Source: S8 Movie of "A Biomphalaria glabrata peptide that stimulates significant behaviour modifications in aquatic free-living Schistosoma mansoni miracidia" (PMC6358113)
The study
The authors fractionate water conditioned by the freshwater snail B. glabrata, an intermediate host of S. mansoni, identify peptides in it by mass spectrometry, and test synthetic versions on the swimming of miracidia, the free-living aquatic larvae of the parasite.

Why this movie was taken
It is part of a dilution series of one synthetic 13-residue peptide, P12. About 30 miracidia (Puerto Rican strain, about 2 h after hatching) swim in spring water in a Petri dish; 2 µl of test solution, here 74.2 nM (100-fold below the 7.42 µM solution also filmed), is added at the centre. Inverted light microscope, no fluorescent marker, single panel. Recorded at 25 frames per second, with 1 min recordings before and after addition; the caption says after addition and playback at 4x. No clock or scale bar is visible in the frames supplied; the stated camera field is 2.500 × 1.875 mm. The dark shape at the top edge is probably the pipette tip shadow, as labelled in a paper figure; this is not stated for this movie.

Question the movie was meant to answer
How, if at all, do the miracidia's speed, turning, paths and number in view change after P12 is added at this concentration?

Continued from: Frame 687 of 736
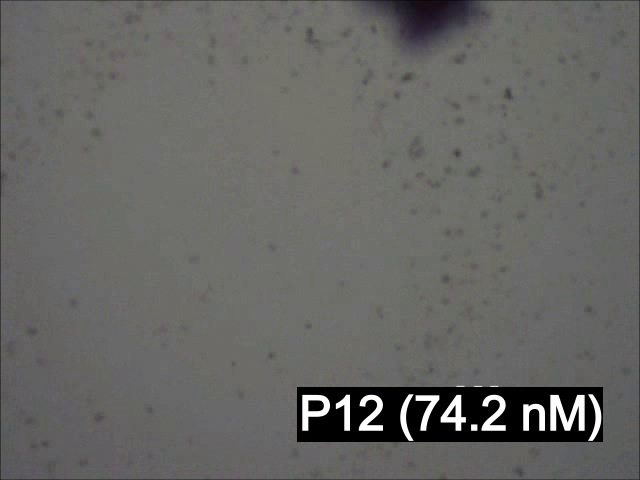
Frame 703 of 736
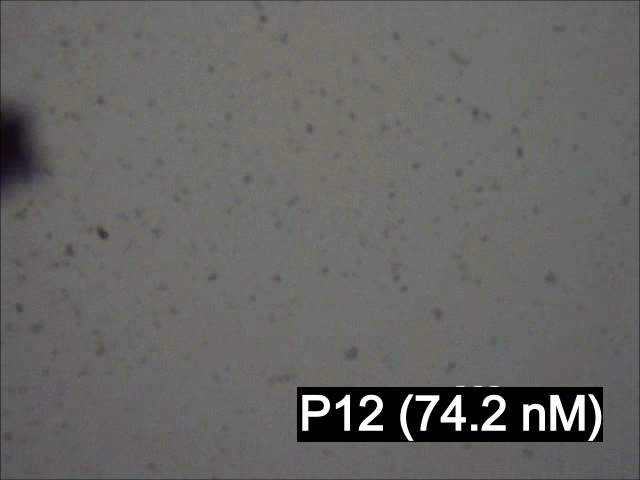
The miracidia are still actively swimming late in the exposure, with about five candidates around the dark mark at frame 692–693, most on the side away from the cleared patch. Larvae were few in the views just before, and the water around the mark was nearly empty before 629, so such sparse moments are local and brief.

The bodies point in different directions and at least one looks bent, so no shared heading is evident. By 695 only one distinct larva and a paler candidate remain in view. If that distinct larva was the one beside the patch at 692, it advanced along its axis at about 1.2 mm/s at 4x playback, below the baseline cruise but not stopped.

One larva lies inside the patch at 697–698. None is clear at 700–701, and a short dark body at 703 may be a foreshortened larva. These groupings form and dissolve within a second, partly as the view moves, so they fit passing traffic as well as P12 retention.

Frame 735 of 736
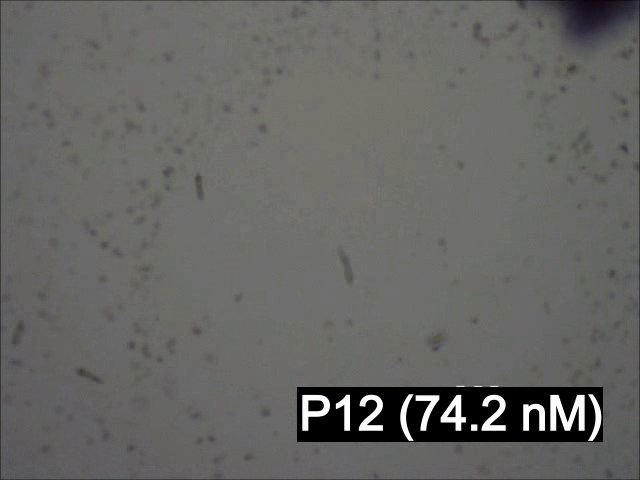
The miracidia are still swimming freely about 98 s after the probable drop, and those in the likely P12 zone now move almost as they did at baseline. From frame 715 to 735 the view is nearly still on the cleared patch, about 3.2 s at 4x playback. One larva crosses the whole patch from its far rim between 723 and 731 at mostly 1.3–1.7 mm/s on a nearly straight path, and typical speed overall is about 1.5 mm/s with heading changes near 30°. Counts run from two or three to one, then rise to about five by 733–735, when larvae inside and outside the rim point in different directions. Their own swimming therefore produces this rise.

The near-normal swimming suggests that the early response has faded, perhaps because P12 has been diluted or the larvae have adapted. Numbers still exceed baseline, so retention or an accumulated local crowd may outlast the turning.

One caution: 98 s exceeds the stated 1 min recording, so absolute times and speeds could be off, but before-and-after ratios would not change if playback speed is constant. No water-drop recording of this dish is available, so P12 is the likely cause of the earlier change, not a proven one.

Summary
Miracidia swim by beating cilia on their epidermal plates and steer through uneven ciliary thrust and muscular bending, probably guided by sensory endings around the anterior papilla. In other work, snail-conditioned water slows them and makes their paths more tortuous, while plain water does not [PMC9652980].

Times assume 4x playback and may be wrong. Before about 16 s, zero to three larvae at a time crossed the field, mostly straight and at about 1.8 mm/s. A pipette arrived at 16–18 s. By 19 s (frame 121), a push of liquid had swept specks from a patch about 1.5–1.7 mm wide, probably carrying P12 unevenly with it. From 20 s larvae looped there at about 1 mm/s, with about three in view on average by 24–32 s and four to five at 41–56 s. Others swam at the probable water edge at 62–64 s and 92–93 s (frames 389–401, 575–579). From about 77 s, larvae on the patch swam faster and straighter again, reaching about 1.5 mm/s at the end, with one to five in view.

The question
The movie answers for number, speed and paths, though not for cause. Larvae in view rose from fewer than one per frame (3–103) to about three (151–203) and four (257–273, 307–343). Typical speed fell from 1.8 to about 1 mm/s and heading change between sightings rose from about 30° to 70–100°; by frames 715–735 these were about 1.5 mm/s and 30°. Lone larvae followed steadily (217–225) and a nearly stationary one (263–273) support the slowing without depending on crowded links. The turning change rests on few baseline turns. Larvae far from the patch and the moving view limit the count. Companion movies fit a dose effect: 7.42 µM P12 brings twelve or more larvae into view, most barely advancing, whereas water from the land snail *Theba pisana* leaves the field nearly empty. No water-drop control was seen, so P12 is the likely cause, not a proven one.

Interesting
1. The response may be transient. Larvae on the patch turned and slowed within seconds, then swam almost normally about a minute later (frames 481–505, 639–669, 715–735). P12 could be diluting below threshold or the larvae could be adapting. Confidence is moderate for the recovery, low for its reason; holding P12 uniform and tracking for minutes, then adding fresh P12, would separate the two.

2. Slow turning alone could gather larvae, without steering toward the source. Headings were unshared at every peak, and looping larvae stayed where they slowed. Confidence is moderate; testing whether turning depends on local concentration or on its change, with tracked larvae in a known gradient, would decide. Larvae also swim up and down (513, 657–659), so two-camera 3D tracking is needed; paired lateral papillae are thought to sense depth [PMC11349301].

3. Delivery is also a mechanical stimulus. Specks were displaced by frame 121, and that flow could move or startle larvae and set where peptide goes. Confidence is high for flow, low for a larval response, because larvae still looped after the specks were almost still. Plain-water and scrambled-peptide drops, with dye to map spreading, would separate touch from chemistry.

